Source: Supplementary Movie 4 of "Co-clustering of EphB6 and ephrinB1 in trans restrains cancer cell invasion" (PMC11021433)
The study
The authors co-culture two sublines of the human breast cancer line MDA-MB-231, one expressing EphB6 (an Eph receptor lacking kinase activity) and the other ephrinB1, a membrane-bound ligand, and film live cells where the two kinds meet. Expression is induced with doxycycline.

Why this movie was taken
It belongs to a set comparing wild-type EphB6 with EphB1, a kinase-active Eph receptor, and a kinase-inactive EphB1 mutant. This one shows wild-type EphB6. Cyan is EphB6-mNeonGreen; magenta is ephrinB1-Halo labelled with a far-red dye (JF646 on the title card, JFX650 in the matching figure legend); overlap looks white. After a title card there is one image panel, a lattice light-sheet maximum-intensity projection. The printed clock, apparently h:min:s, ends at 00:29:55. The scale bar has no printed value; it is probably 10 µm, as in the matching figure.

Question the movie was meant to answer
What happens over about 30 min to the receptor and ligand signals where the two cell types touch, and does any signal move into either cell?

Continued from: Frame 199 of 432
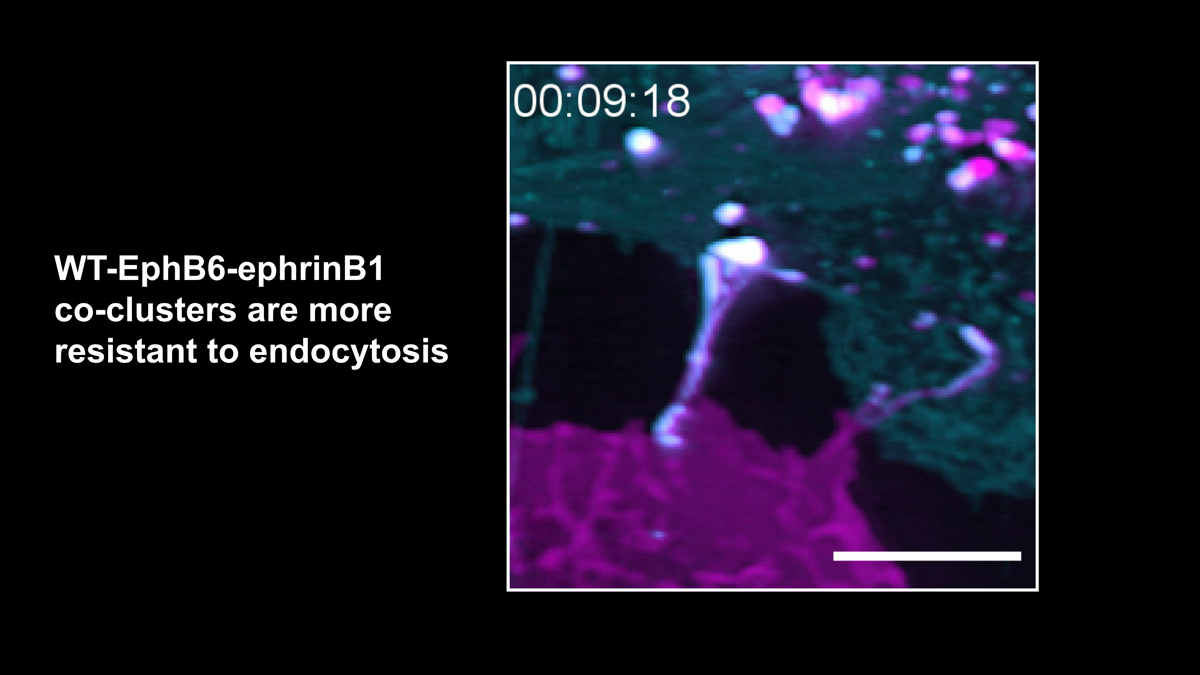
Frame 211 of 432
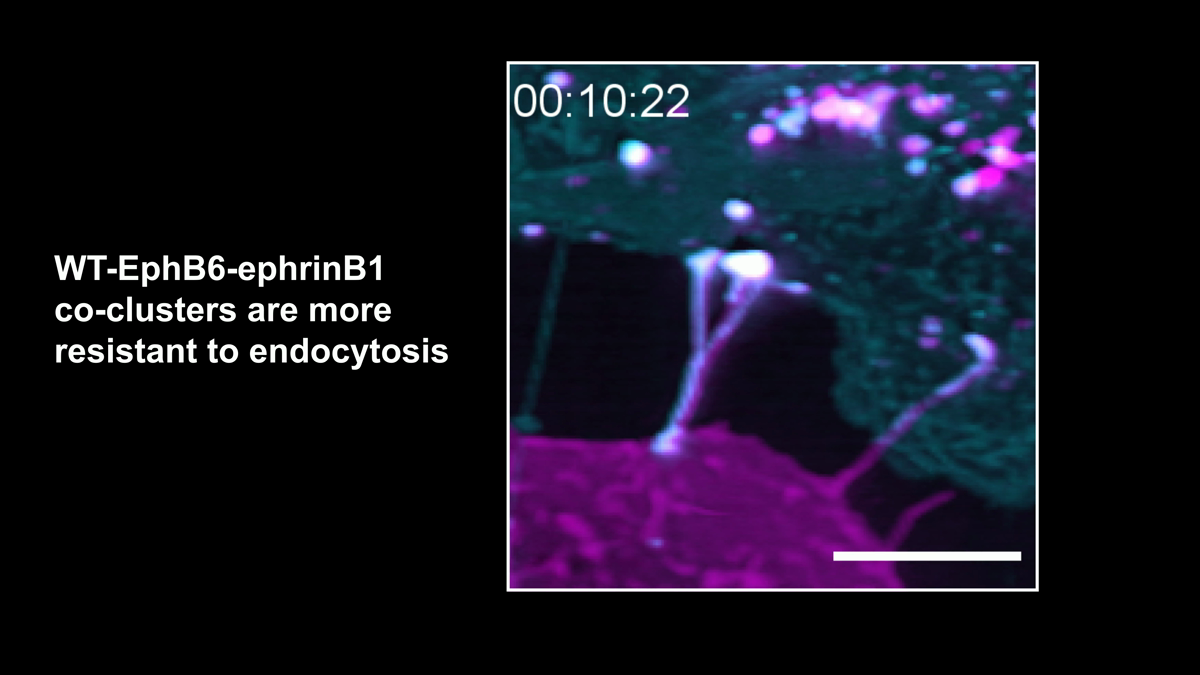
The ephrinB1 cell is pulling back, and its bound filopodia hold. By 10:22 its edge beside the right filopodium has withdrawn roughly 4 µm. The bent shaft straightens between two fixed ends while its EphB6-rich tip stays put, as expected if the co-cluster anchors it under tension. The ligand-rich base is exposed again, and the new knob I described there is gone as a separate structure by 9:50, perhaps merged into the shaft. A new filopodium near the EphB6 cell by 10:06 gathers no receptor.

The middle bridge unzips further into double-labelled strands joined lower down. The bright left one ends in its own co-cluster beside the main one; a thinner right one reaches the margin under the main cluster, near the fragment. The main cluster's own filopodium shows only as a short receptor-bearing stub, its ligand shaft probably hidden in the bundle. The main cluster remains bright and shows no uptake.

The smaller co-cluster jumps from about 2 to 3.5 µm behind it between 9:26 and 9:34, then slips back to about 3 µm. That burst favours motor-driven transport, but faint ligand-bearing strands appear near it, so it may still be tethered at the surface.

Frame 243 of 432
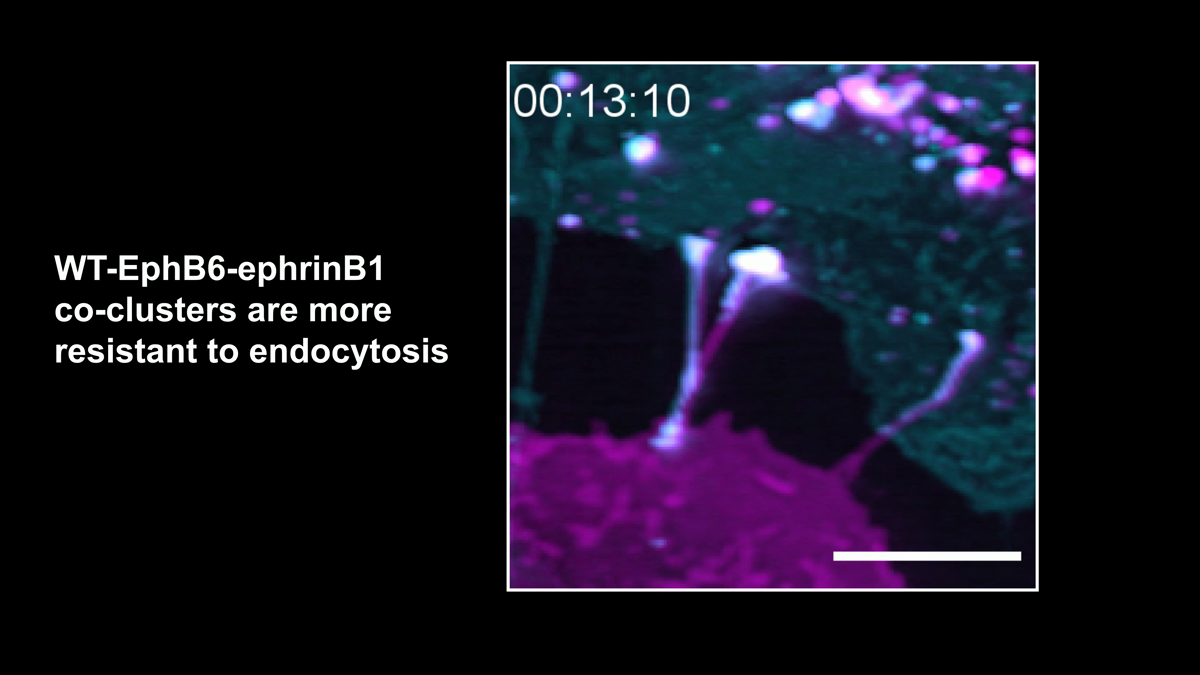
The EphB6 cell now probably completes uptake of the small co-cluster, which strengthens the case for internalization. The cluster carries both proteins as it moves from about 3 µm behind the main contact at 10:46 to roughly 5 µm by 11:18. It waits there until 12:06 and is gone 8 s later, probably by running into the puncta gathered deeper in the cell, where a double-labelled mass brightens. A ligand-rich spot appears nearer the contact at 11:58 while the cluster is still in view, so it is a different punctum.

The thin right strand of the bridge meanwhile lets go. From about 12:06 its receptor-bearing lower end draws off the shared stem, and it shortens by more than 1 µm in a minute before merging at the margin by 13:10. It leaves bare the main cluster's own filopodium, ligand-only below a short EphB6 stub. The strand seems to carry some ephrinB1, so a little ligand membrane may have gone with it.

The main co-cluster stays bright at the margin and the neighbouring fragment draws into it, so this material is consolidated at the contact rather than visibly engulfed. The unbound ephrinB1 filopodium and a brief EphB6 protrusion at 12:14 withdraw while the main bound filopodia hold.

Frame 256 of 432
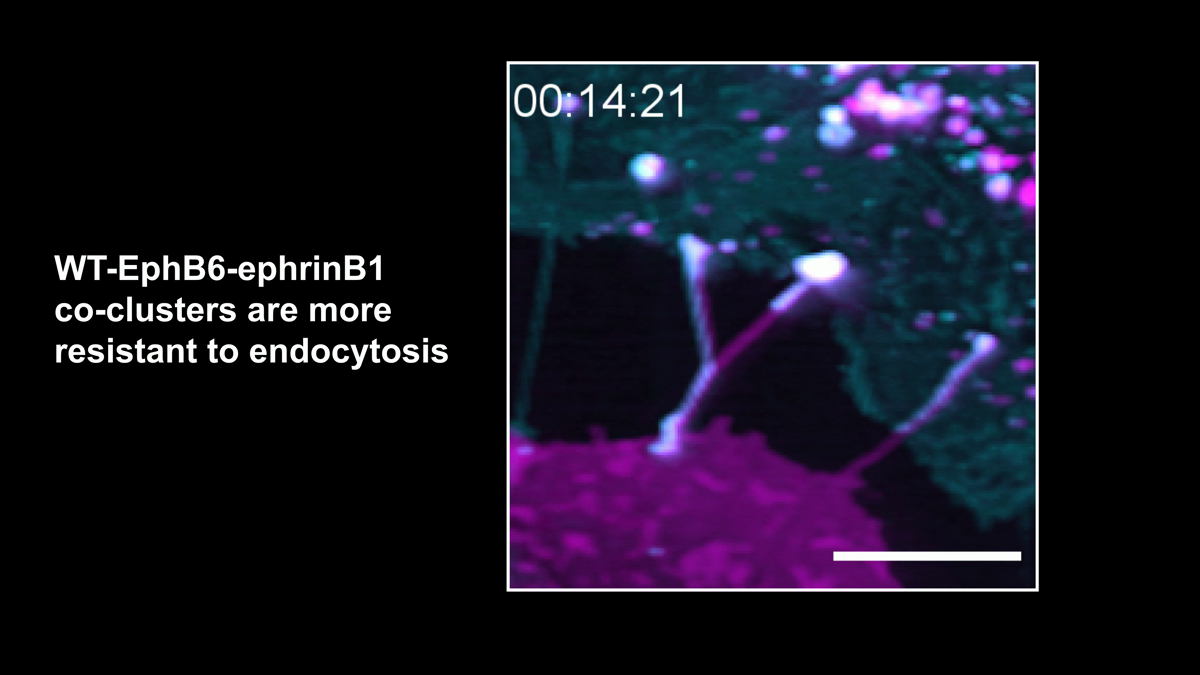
The EphB6 cell's margin probably snaps sideways, carrying the main co-cluster along rather than engulfing it. The cluster hardly moves until 14:13, then shifts about 3 µm within the next 8 s and stays compact and bright. A sudden release of tension in that edge fits better than gradual drift, though what gave way is not visible. Small double-labelled puncta now lie along the margin where the cluster had been; they may be fragments shed as it moved.

The ephrinB1 filopodium follows without detaching, so the co-cluster transmits force across the contact. The two filopodia spread into a wide Y, with the left one kinked at a still-joined stem. The right branch carries EphB6 only near its tip, while the left branch and stem carry both proteins, supporting a receptor protrusion that follows the left branch.

Separately, the ligand-rich punctum near the contact travels inward by nearly 4 µm from 13:41 to 14:05, which suits motor transport of a vesicle. With little receptor signal, it is not clear evidence of co-cluster uptake.

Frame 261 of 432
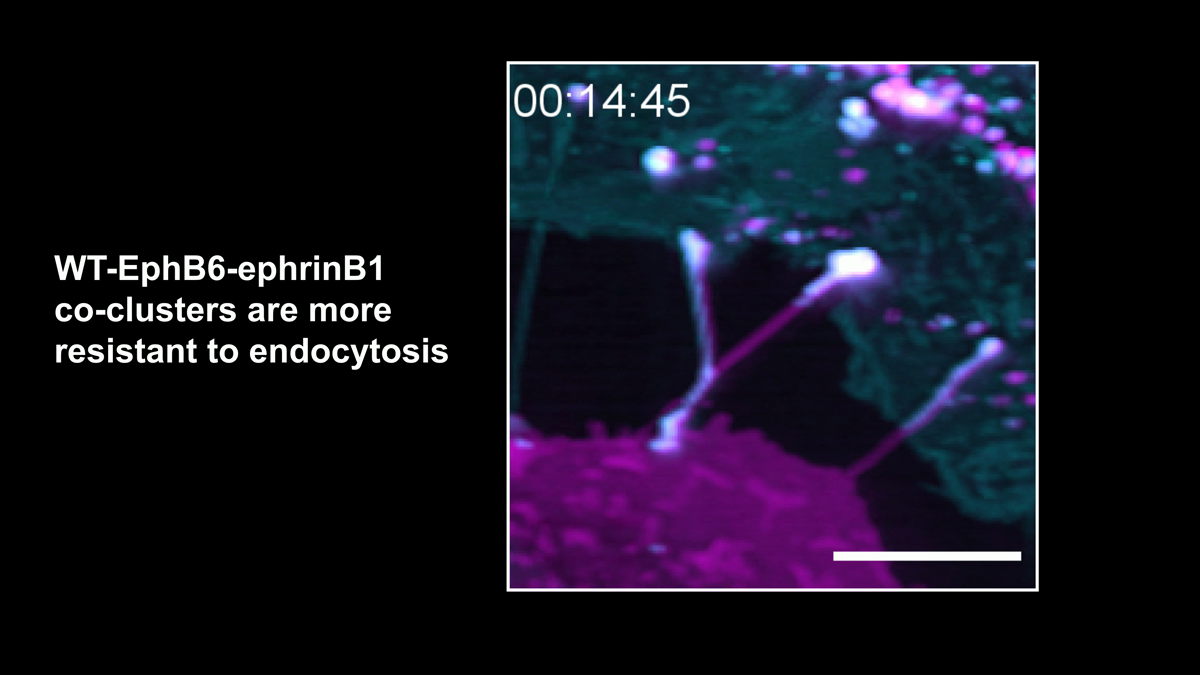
The EphB6 cell keeps pulling its main co-cluster sideways, but the pull is easing. The cluster moves about 1 µm in the first 8 s, then roughly 0.4 µm in each of the next two steps, as expected if released tension is settling. Puncta deeper in the cell shift about 1 µm the same way, so part of this is movement of the cell itself, and the cluster stays compact and bright at the margin without uptake.

The ephrinB1 filopodium lengthens by nearly 2 µm, mostly along its ligand-only shaft. It may be drawing on membrane from its base or unzipping slightly from its partner, and the bound tip holds. Small marginal puncta trail the cluster, one gaining on it, so they are mobile along the edge.

At the right filopodium's tip, a small double-labelled punctum separates and lies 1.3–1.6 µm away by the end. That could be a pinched-off fragment on its way to uptake, but it might equally be a passing vesicle.

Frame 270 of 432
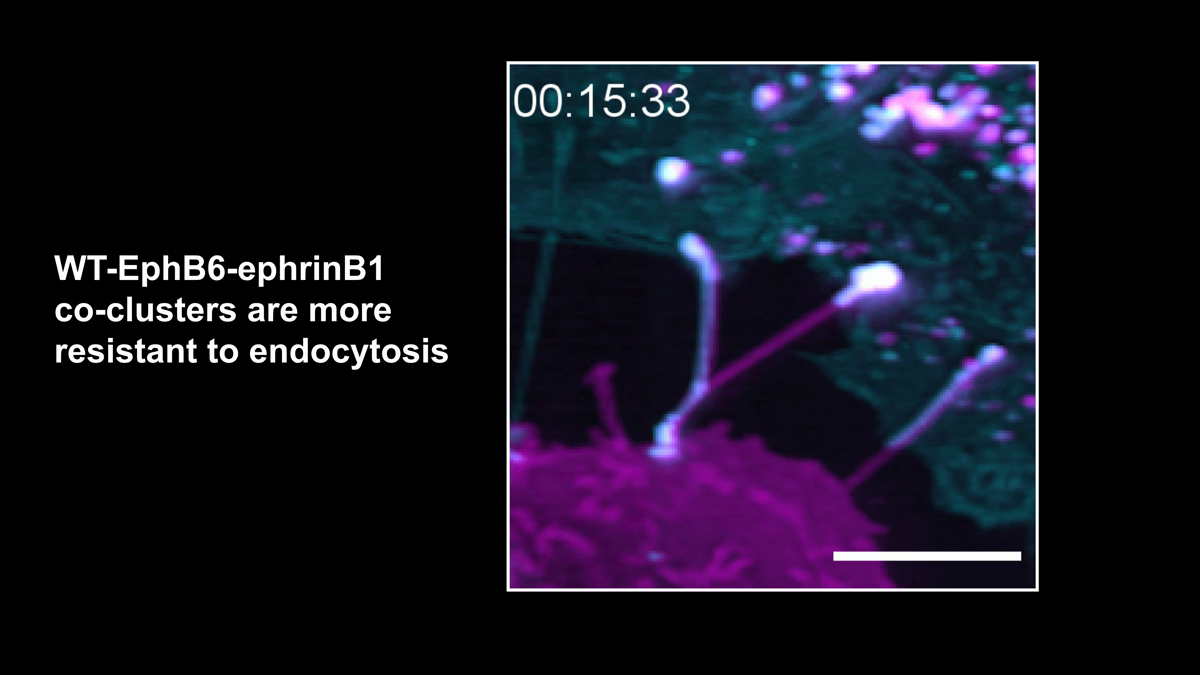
The EphB6 cell still holds its main co-cluster at the margin as the sideways drift slows. The cluster shifts only about 1.4 µm in 48 s, and puncta deeper in the cell move roughly 1 µm the same way, so most of this is the cell carrying its contact along. The cluster stays bright, and neither it nor the small puncta trailing it along the edge visibly go inward.

The fork between the two bound filopodia moves nearly 1 µm toward the ephrinB1 cell while the right branch lengthens by just over 1 µm. That favours unzipping under tension as its source of length. The EphB6-rich neck on that branch shortens toward the cluster, probably because the receptor membrane there is retracting or compacting. The left branch meanwhile bows near its tip.

From about 15:17 the ephrinB1 cell extends a new filopodium, roughly 3.5 µm long by 15:33, which gathers no EphB6 in the gap. The punctum that left the right filopodium's tip cannot be traced reliably, so its uptake remains unsupported.

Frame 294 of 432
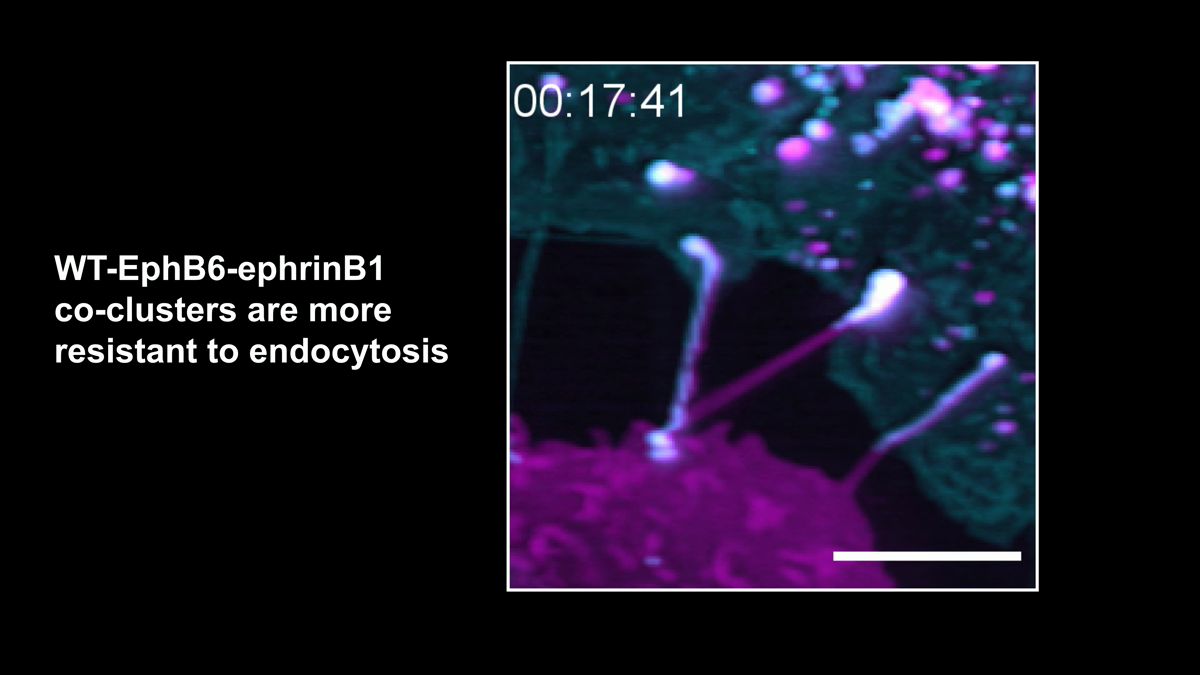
The two bound filopodia unzip almost to their base, adding to the evidence that the right branch gained length by unzipping. The fork holds nearly still until 17:17, then drops about 2 µm toward the ephrinB1 cell by 17:41 as the kinked left branch snaps straight. Tension probably overcame whatever joined the shafts, while both tip contacts held. The left branch keeps both proteins along a patchy shaft, whereas the right one stays ligand-only outside its tip, so receptor follows one filopodium and not its neighbour.

The EphB6 cell keeps its main co-cluster bright at the margin. From about 16:13 the cluster stretches into a teardrop tapering along the filopodium, probably pulled or remodelled, with no piece visibly carried inward. The small marginal puncta also stay at the edge.

Deeper in the EphB6 cell, large ligand-rich puncta emerge beside the central mass after 17:01. They probably represent redistribution of older vesicles rather than new uptake.

Unbound protrusions are again short-lived: the new ephrinB1 filopodium bends and is gone by 16:37, and an EphB6 spike crossing the bound shaft's path at 15:57 withdraws by 16:13.

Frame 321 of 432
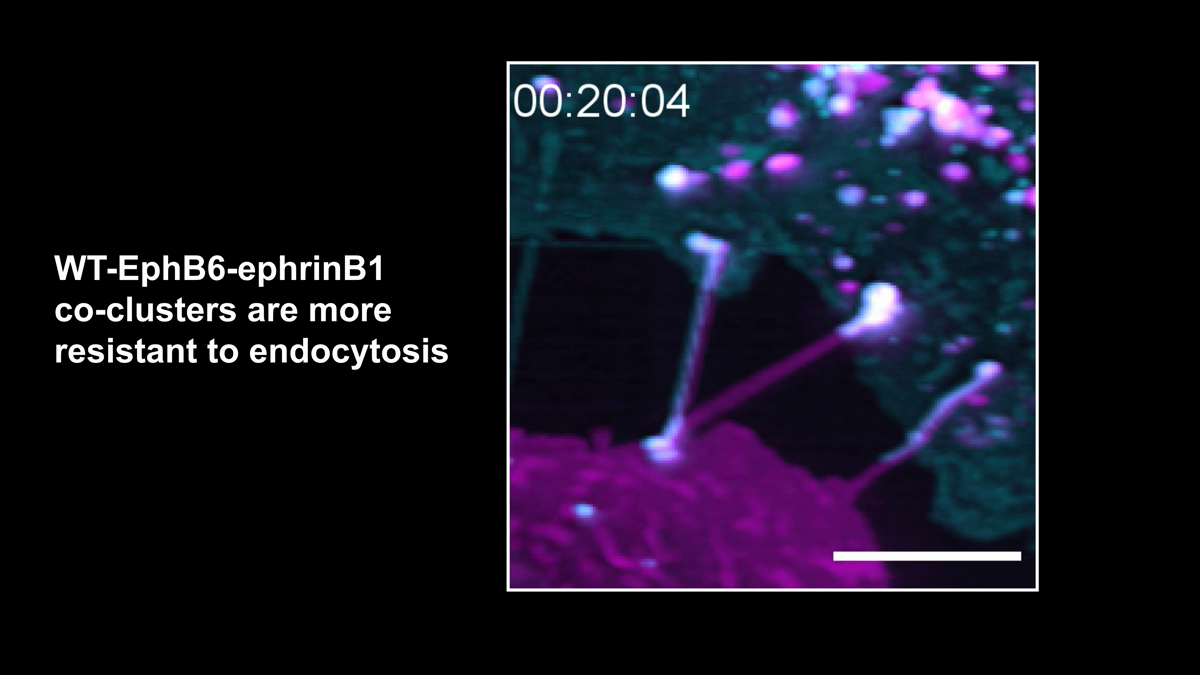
The EphB6 cell keeps its main co-cluster at the contact for another two and a half minutes. The cluster stays bright, shifts by less than 1 µm, and ends blunter, with its tail bent into a short foot. Membrane is probably compacting into it, with no visible piece carried inward. Among the small marginal puncta, a ligand-rich one passes its double-labelled neighbour and comes to lie beside the cluster by 19:17. The puncta therefore move independently along the edge, and this one heads toward the contact.

Deeper in the EphB6 cell, two large ligand-rich puncta meet near the central mass by 18:29, then move outward in tandem, several micrometres by 19:17, before almost stopping. That run-and-pause suits motor transport of older vesicles.

A bright receptor-rich punctum comes into view over the ephrinB1 cell at the edge of the field at 19:09, slips out, and is back from 19:49. It arrives from outside the field, not from the bridge's knob, so it could be EphB6 taken up in the opposite direction at another contact, or have another origin. The three bound filopodia persist; the right one kinks by 20:04, probably from lost tension.

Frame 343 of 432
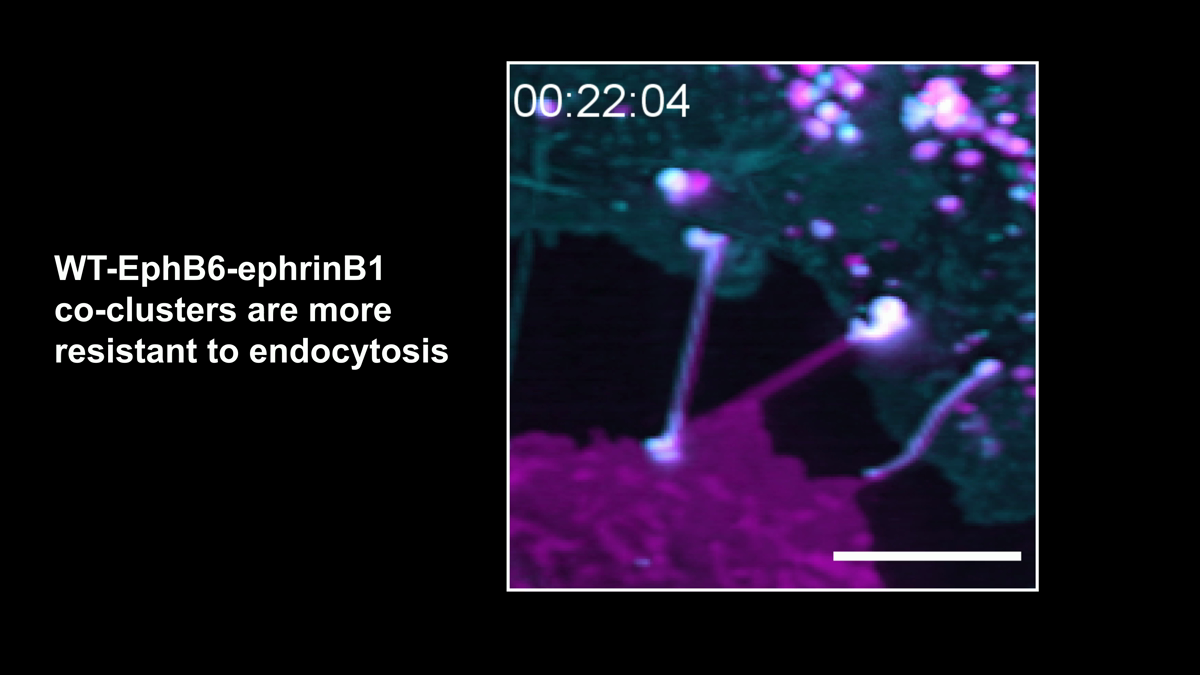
The EphB6 cell still retains its main co-cluster, and the contact keeps extending. Along the right filopodium, EphB6 spreads down almost to the ephrinB1 cell's edge by 22:04, and the ligand-only base nearly disappears. The EphB6 cell's margin now stands clear of that lower shaft, so a receptor-bearing protrusion must follow the filopodium, settling my earlier doubt about a hidden edge.

The ephrinB1 cell also spreads. Its base splits into strands beside the right branch at 21:24, then fills in, shortening the exposed shaft by several micrometres. The bound tip probably holds the filopodium as a track for the advancing lamella. The main cluster folds into a hook but stays bright, with no visible uptake.

Deeper in, the tandem ligand-rich puncta part, and a double-labelled punctum comes outward to near the margin by 21:24, suiting vesicle transport in both directions.

The receptor-rich punctum over the ephrinB1 cell is not lost: it runs about 4.6 µm between 20:13 and 20:29, then lingers at the lower border of the field until about 21:40. Some 0.3 µm per second suits motor transport, so it is probably a vesicle inside the ephrinB1 cell. Some EphB6 may therefore have entered that cell earlier.

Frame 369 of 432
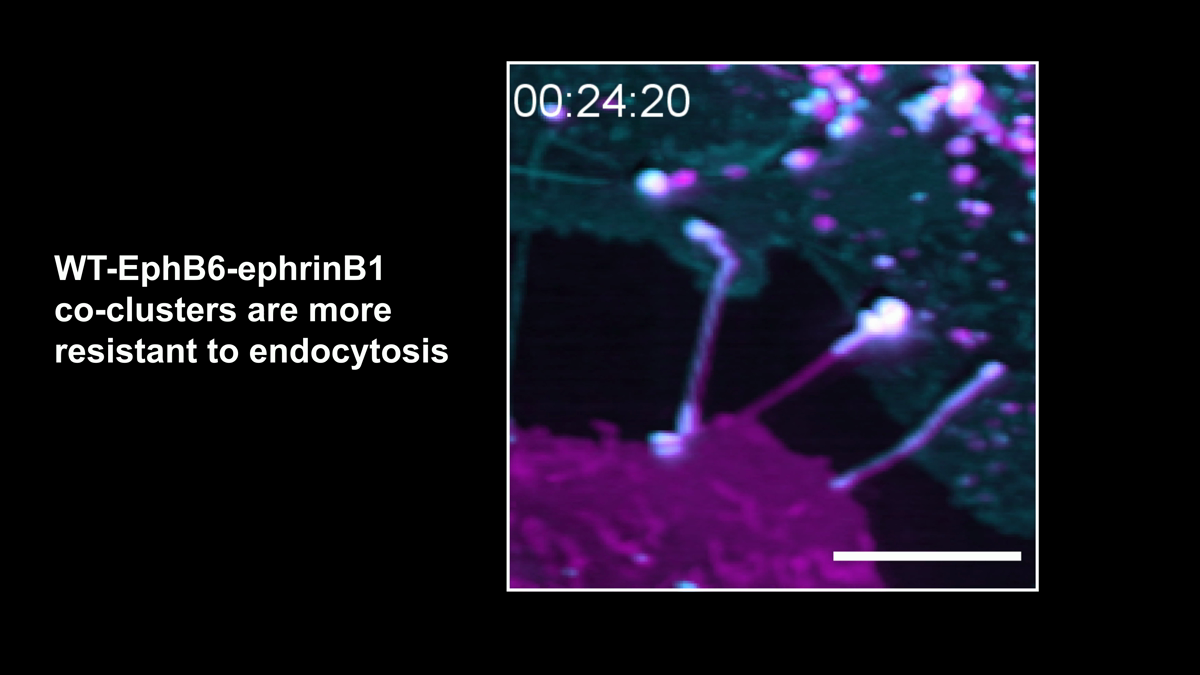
The EphB6 cell keeps its main co-cluster in place while EphB6 creeps along its bound filopodium. The hook closes up, and from 22:52 a receptor-bearing neck grows about 1 µm down the formerly ligand-only shaft, reversing its earlier shortening. The protrusion there is probably re-extending, or material is being drawn out of the cluster.

The ephrinB1 cell's edge retreats by about 1.5 µm beside the right filopodium. The shaft straightens, and its EphB6-rich end stays attached to the receding edge, so that contact bears tension at both ends. The left branch bows by 23:32, then kinks sharply as a longer stretch of it lies over the EphB6 cell.

Near the main cluster, a ligand-rich punctum parts from its double-labelled neighbour and moves over 2 µm inward, while the neighbour stays close to the margin. The double-labelled punctum that had come outward earlier turns back and probably rejoins the deeper puncta by 23:08. Its round trip marks it as an older vesicle visiting the margin, not fresh uptake from the contact.

